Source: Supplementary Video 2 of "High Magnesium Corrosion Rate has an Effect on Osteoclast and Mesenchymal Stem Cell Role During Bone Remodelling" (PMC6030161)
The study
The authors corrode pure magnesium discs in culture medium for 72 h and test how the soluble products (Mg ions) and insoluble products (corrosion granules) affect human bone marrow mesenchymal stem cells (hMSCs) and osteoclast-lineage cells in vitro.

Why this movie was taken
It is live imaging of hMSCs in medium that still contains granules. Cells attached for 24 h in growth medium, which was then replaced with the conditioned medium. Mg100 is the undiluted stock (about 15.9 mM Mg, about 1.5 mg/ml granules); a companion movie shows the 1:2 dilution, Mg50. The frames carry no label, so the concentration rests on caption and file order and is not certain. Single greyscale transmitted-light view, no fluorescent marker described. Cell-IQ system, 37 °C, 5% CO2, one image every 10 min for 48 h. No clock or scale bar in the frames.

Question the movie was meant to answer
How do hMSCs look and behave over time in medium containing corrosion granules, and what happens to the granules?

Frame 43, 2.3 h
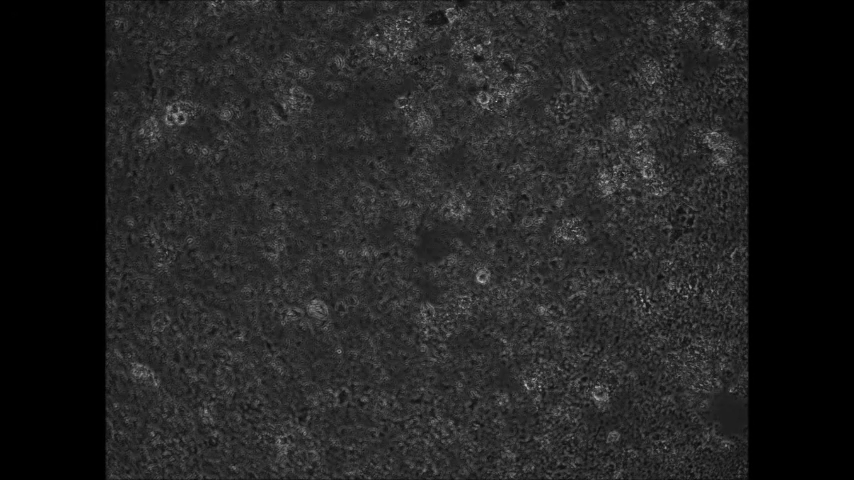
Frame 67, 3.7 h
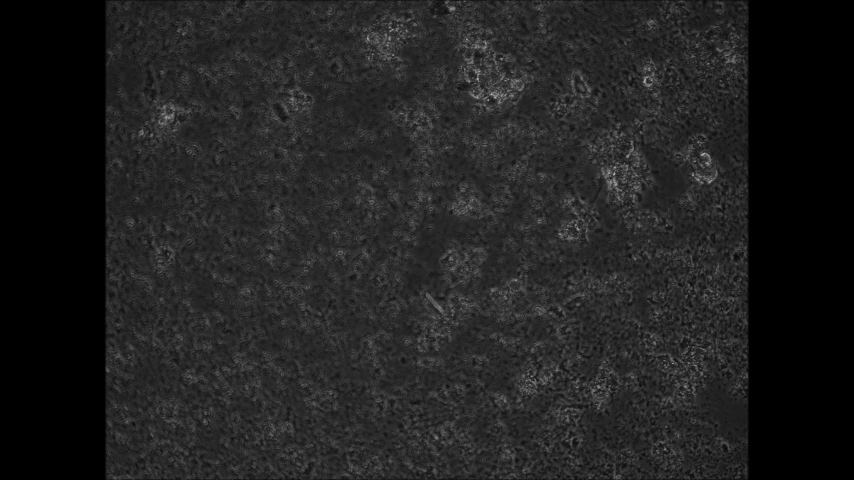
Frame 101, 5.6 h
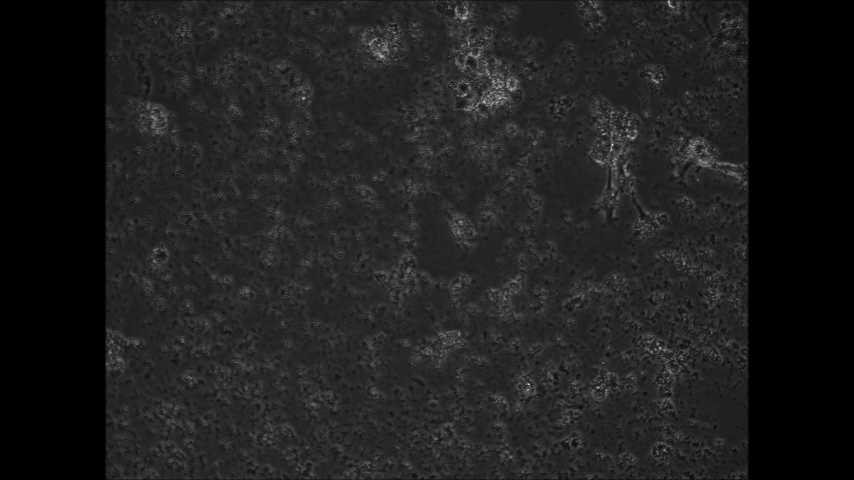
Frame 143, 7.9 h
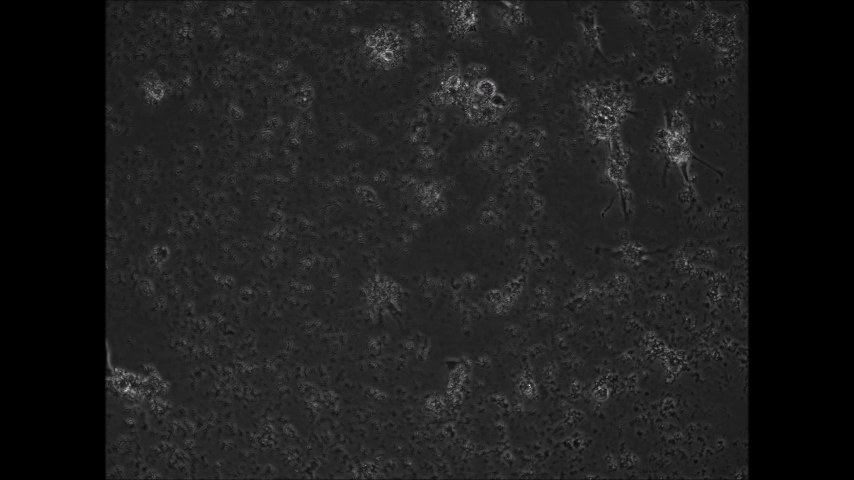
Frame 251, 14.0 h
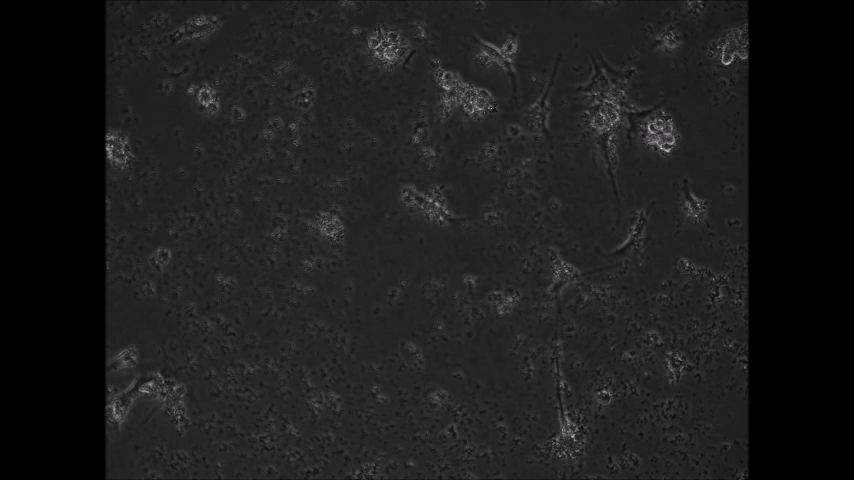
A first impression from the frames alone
Carpet clears in two phases: fast thinning from about 4 to 10 h, then a resistant residue. Seen: most bare surface appears between about 4 and 10 h (about 3% to 39% in the notes), including places without a resolved cell. After about 12 h undisturbed patches keep their pattern for many hours. Clearing by cells alone should continue while motility stays vigorous. Established: magnesium hydroxide dissolves more readily as pH falls, and carbonates and calcium phosphates differ in solubility. Inference: a soluble or loosely settled fraction may leave early, in part as CO2 buffering restores pH, leaving a less soluble or substrate-bound residue. Hidden cells or washing away could do the same.

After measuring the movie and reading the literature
Magnesium granules disappear where no cells are seen
In one movie of stem cells under a carpet of magnesium corrosion granules, the carpet thins over about ten hours as much where no cell is seen as where cells pass, and then leaves a stable residue, so part of what looks like clean-up by cells may be granules dissolving, though no cell-free dish was filmed to prove it.

No film of granules without cells exists, and pH and ions were not recorded. The chemistry is therefore untested. What can be tested is whether the carpet thins away from cells, and in this one field it does.

Bare floor rises from about 4% to 37% between 4 and 10 h. I marked every place where a cell was visible in that window by its appearance and looked outside it. There, with a 10-pixel margin, bare floor rises from 6% to 40%; with a 30-pixel margin, from 6% to 37%. The gain per area is about the same inside and outside. Thinning is unrelated to distance from visible cells in 52 tiles. Frames matched for sharpness show the same rise and a plateau near 47%, so focus does not explain it.

The loss slows almost to a stop. Away from cells, 174 of 200 granules weaken between 5 and 10 h, but only 25 of 200 between 12 and 18 h. A patch without cell-like motion stays nearly constant to 36 h. The first reader's timing needs adjusting: contrast falls fastest before 4 h and slows continuously, while settling and focus blur the first 3 h.

Dissolution of one part of the carpet, leaving a less soluble part, is my best explanation at about 60% (inference). The stock formed beside corroding metal and measured pH 8.5; it was then used away from the metal with serum. Two results count against the simple form. Granules that survive to 12 h were no stronger at 5 h, so survivors did not measurably shrink; a layer on top may have gone instead, which settling could also do. And the stock was made under 5% CO2, so restored CO2 buffering is a weak trigger. An earlier comparison of gradual and abrupt loss was partly circular, and I dropped it.

The diluted Mg50 movie also clears early and sooner, but cells are too dense there to separate the causes, and much loss is abrupt.

The paper shows 0, 24 and 48 h only, and assigns clearance to migrating, ingesting cells (Figs 4, 5, 10). That cells take up granules is not disputed here. The nearest paper opened shows albumin raising the soluble fraction of magnesium corrosion products, so the kind of event is known. What is left is the time course and its independence of visible cells in one field, a warning that granule loss in this assay should not be read as cellular clearance without a cell-free control.

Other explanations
1) Cells sweep or eat it all, including hidden cells (about 10% as main cause at 4-10 h). For: visible cells clear tracks, TEM shows filled autolysosomes. Against: equal gain outside cell-visited places, no distance effect. Thin processes and cells hidden before 4 h could be missed by the mask.
2) Settling, compaction or refocusing of a layered carpet (about 20% as main cause at 4-10 h; likely large before 3 h). For: brightness peak at 1.6 h, 3-to-12 h pattern correlation only 0.39, survivors not stronger earlier. Against: focus-matched frames show the same rise in bare floor.
3) Washing away (about 5%). Against: no flow in kymographs.
4) Phase change or coating that lowers contrast without mass loss: not excluded (about 5%).
5) Acid or chelators released by cells at a distance: a form of dissolution without contact, not excluded; it would not be cell-independent.

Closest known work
PMC10761199 (opened, passages), nearest: serum albumin increases the soluble fraction of Fe, Mg and Zn corrosion products. Same: corrosion products dissolve chemically in protein-containing fluid. Differs: corroding sheets and bulk fractions, no filmed granules. Left as new: timing, spatial evidence away from visible cells, and a stable residue, in one field.
PMC6030161 (source, opened): same movies; clearance assigned to cells; no kinetics.
PMC5151114 (opened, passages): Mg corrosion particles on macrophages, immune read-outs; no particle time course in the passages read.
PMC9062425 and PMC8613255 (listings only, leads): dissolution versus cellular resorption of Mg phosphate; amorphous Mg carbonate as a precursor.

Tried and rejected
Cannot be run: cell-free granules, pH, ions, mineral identity.
Withdrawn: my first contrast of 'gradual loss in quiet zones, abrupt in swept zones' is partly circular, because quiet zones were chosen for lack of motion and so exclude abrupt loss. Replaced by the appearance mask.
Against my reading: (a) template amplitude is biased, since 5 h templates give only 0.83 one hour EARLIER, and the null is 0.24 with 22% chance matches, so '65% still match' overstated survival; (b) templates taken at 12 h give 0.86 at 5 h and 0.79 at 4 h, so survivors were not stronger before; (c) Mg50 loss in low-motion zones is fairly abrupt (0.83 vs 1.08 in moving zones); (d) bare area still rises slowly after 10 h in the motion-quiet zone, 0.11 gained and 0.06 lost by 18 h; (e) fading is graded (54/98/48 of 200), without two clear granule classes, and did not depend on initial contrast; (f) 25 of 200 still weaken at 12-18 h.
No trend with starting density (rho 0.05). Bare fraction after the 18.2 h focus step not used. Seven literature searches (21-23, 26-28 and one within them repeated by topic: six calls in all) showed no filmed time course of granule dissolution.

